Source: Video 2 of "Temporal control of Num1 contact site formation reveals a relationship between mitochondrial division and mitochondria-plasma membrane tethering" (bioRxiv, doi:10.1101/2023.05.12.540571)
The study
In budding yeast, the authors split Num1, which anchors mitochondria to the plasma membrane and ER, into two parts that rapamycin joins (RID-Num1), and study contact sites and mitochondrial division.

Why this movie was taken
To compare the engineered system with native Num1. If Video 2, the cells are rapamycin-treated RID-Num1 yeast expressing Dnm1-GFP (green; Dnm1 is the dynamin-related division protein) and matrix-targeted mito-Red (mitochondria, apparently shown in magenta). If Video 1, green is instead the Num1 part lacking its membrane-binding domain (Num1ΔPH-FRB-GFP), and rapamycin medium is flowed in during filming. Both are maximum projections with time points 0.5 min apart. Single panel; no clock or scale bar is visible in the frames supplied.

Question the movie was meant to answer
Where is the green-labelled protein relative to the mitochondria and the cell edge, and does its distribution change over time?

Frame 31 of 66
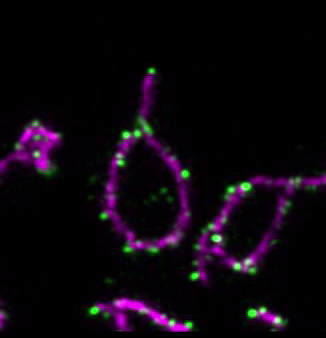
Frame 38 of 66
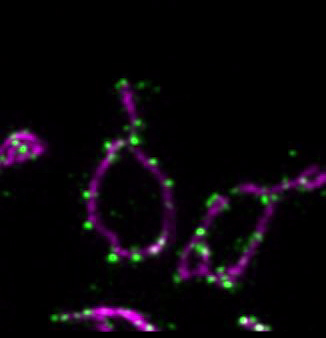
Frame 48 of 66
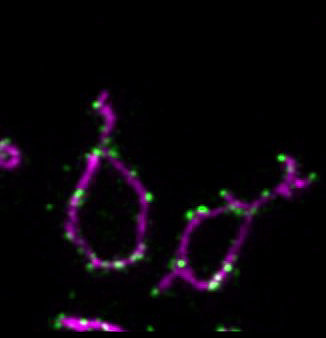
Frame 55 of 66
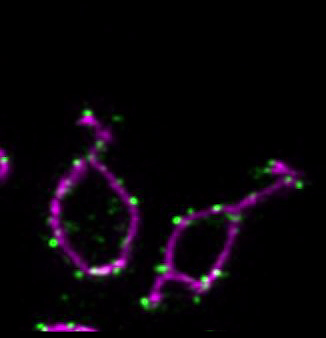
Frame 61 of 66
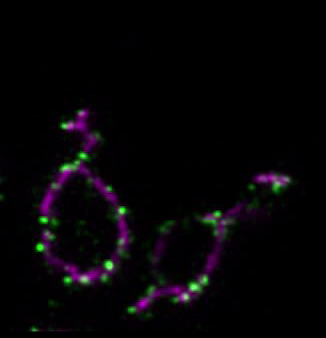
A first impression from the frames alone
The two best division candidates leave ends next to GFP sites that were there long before the break. Frames: the corner of the neighbouring network carries GFP at most time points from frame 8. It opens at frame 38, keeps GFP along the hooked end, and later the tubule extends past a corner punctum (frames 46-48). On the large loop the lower broken end at frame 65 stops at the left flanking punctum, present since frame 1, while the thin neck lay higher. Inference: a long-lived assembly may not be the cutter but an anchor that sets tension nearby and limits how far the cut end recoils. This offers a spatial form of the study's idea that tethering supports division.

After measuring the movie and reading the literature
A mitochondrial cut end stopped at a cortical focus
In a film of two yeast cells, one of four mitochondrial ends made by two apparent breaks came to rest at a Dnm1 spot that had stayed put for the whole film, while the other break opened at a long-standing spot, so a role for such spots as anchors is untested.

What would decide this could not be tested: Num1 is unlabelled, no untethered Dnm1 movie exists here, and there are only two apparent breaks. One of their four ends rests at a Dnm1 focus that lasts the whole film; three do not.

In budding yeast, Num1 pins mitochondria to the cell edge and Dnm1 divides them. The first reader proposed that long-lived GFP spots anchor rather than cut. The file holds 20 time points of the cell in Fig. S5, so green is Dnm1-GFP with Num1 tethering switched on.

On the large loop, after drift correction, the left-flank focus stays within 6 px of one place at 20 of 20 time points. The loop is closed until 8.5 min, has a narrow gap at 9.0 and a wide one at 9.5 min. The gap first opens 23 px, about 1 um by a rough scale, from that focus. The lower end then moves 16 px and rests 5 px from it; the upper end moves 9.5 px and stops 40 degrees from any persistent focus. GFP near the cut came and went, and its closeness is not reliably above chance (8-25% at 8.5 min, 23-51% at 9.0 min), so I cannot name the cutter.

The neighbour does not repeat this. A focus present at 9 of 11 earlier time points lies where its corner opens between 5.0 and 5.5 min, and weaker foci then sit by both ends, the ordinary look of Dnm1 at a division. A second focus, present at 17 of 18 time points, did not hold the hooked end, which went from 10 to 28 px away before the network reconnected by 7.0 min.

Late in the film the neighbour's arm and foci fade together, probably by axial movement. The loop kept its brightness and flank focus, so its gap is probably real, though seen wide open once. A random position lies within 5 degrees of a persistent focus 9-17% of the time under definitions that include this focus; the strictest definition excludes it.

The paper reports stable cortical Dnm1, seemingly inactive in division, and proposes tension from Num1 tethers. Fig. S5 stops before either break; the other figures viewed (1, 4, 5, 6, S3) give no recoil. Murley 2013 scored divisions against ER-tether foci. Lackner 2013 was not read. What is left is one end in one cell. Whether it was held, and by Num1, is untested; many divisions with labelled Num1, filmed faster, with and without rapamycin, would decide.

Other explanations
1. Anchor sets how far the end recoils (about 15%). For: 1 of 4 ends, 5 px from the focus after moving 16 px. Against: 1 of 2 loop ends stopped 40 deg from any persistent focus; the neighbour's end went on to 28 px. 2. Axial movement rather than division (about 10% for the loop; likely for the neighbour's late loss). For: at 8.5-9.5 min the neighbour's left arm fades 77, 36, 9 and its corner foci vanish; faint dots inside the loop are 7-8, against 0-5 earlier. Against, for the loop: median red 97, 87, 105, flank focus stays 245, 247, 173, gap starts narrow. 3. The long-lived focus cuts the tubule itself: against on the loop (23 px away), favoured at the neighbour; 1 of 2 breaks. 4. Overlapping tubules sliding apart at the neighbour's corner (about 20% for that event): a projection cannot exclude it.

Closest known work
Nearest: the source paper (10.1101/2023.05.12.540571, opened): stable cortical Dnm1, seemingly inactive in division, and the tension idea. Left as new: one end resting at such a focus, n = 1. PMC3654481 (Murley 2013, passages opened): ERMES foci at 54-60% of yeast divisions against about 10% by chance, passing to one of the two new tips; tips separate in 15-60 s in wild type; Dnm1 is adjacent. Same: division sites scored against foci. Differs: ERMES rather than cortical foci; no stop of recoil in the passages read. PMC13364638 (passages opened): mammalian DRP1 moves along mitochondria and stalls at coming fission sites; the intermittent GFP near the loop cut is too coarsely sampled to compare. PMC12215465 (passages opened): stable Dnm1 constrictions without fission; not about cortical anchors. PMC3568298 (a guessed id) was unavailable, and Lackner 2013 and Cerveny 2007 were not read.

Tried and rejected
Rejected: that both breaks behave alike (1 of 2 opened at a long-lived focus). Withdrawn after a check: my own reading that a newer focus cut the loop; GFP had visited that place at 3.0-4.5 min, and the proximity is not above chance at 8.0 or 9.0 min. Following foci as moving particles was abandoned because 30 s spacing leaves identity unclear. Pure focus loss for the loop gap was judged unlikely from red intensity and the flank focus. The neighbour's loss at 9.0-9.5 min was not counted as a break because red and GFP vanish together. Four hand-picked fixed foci gave 11% within 5 deg; foci chosen by rule gave 3-17%, the 3% under a definition that drops the focus in question.

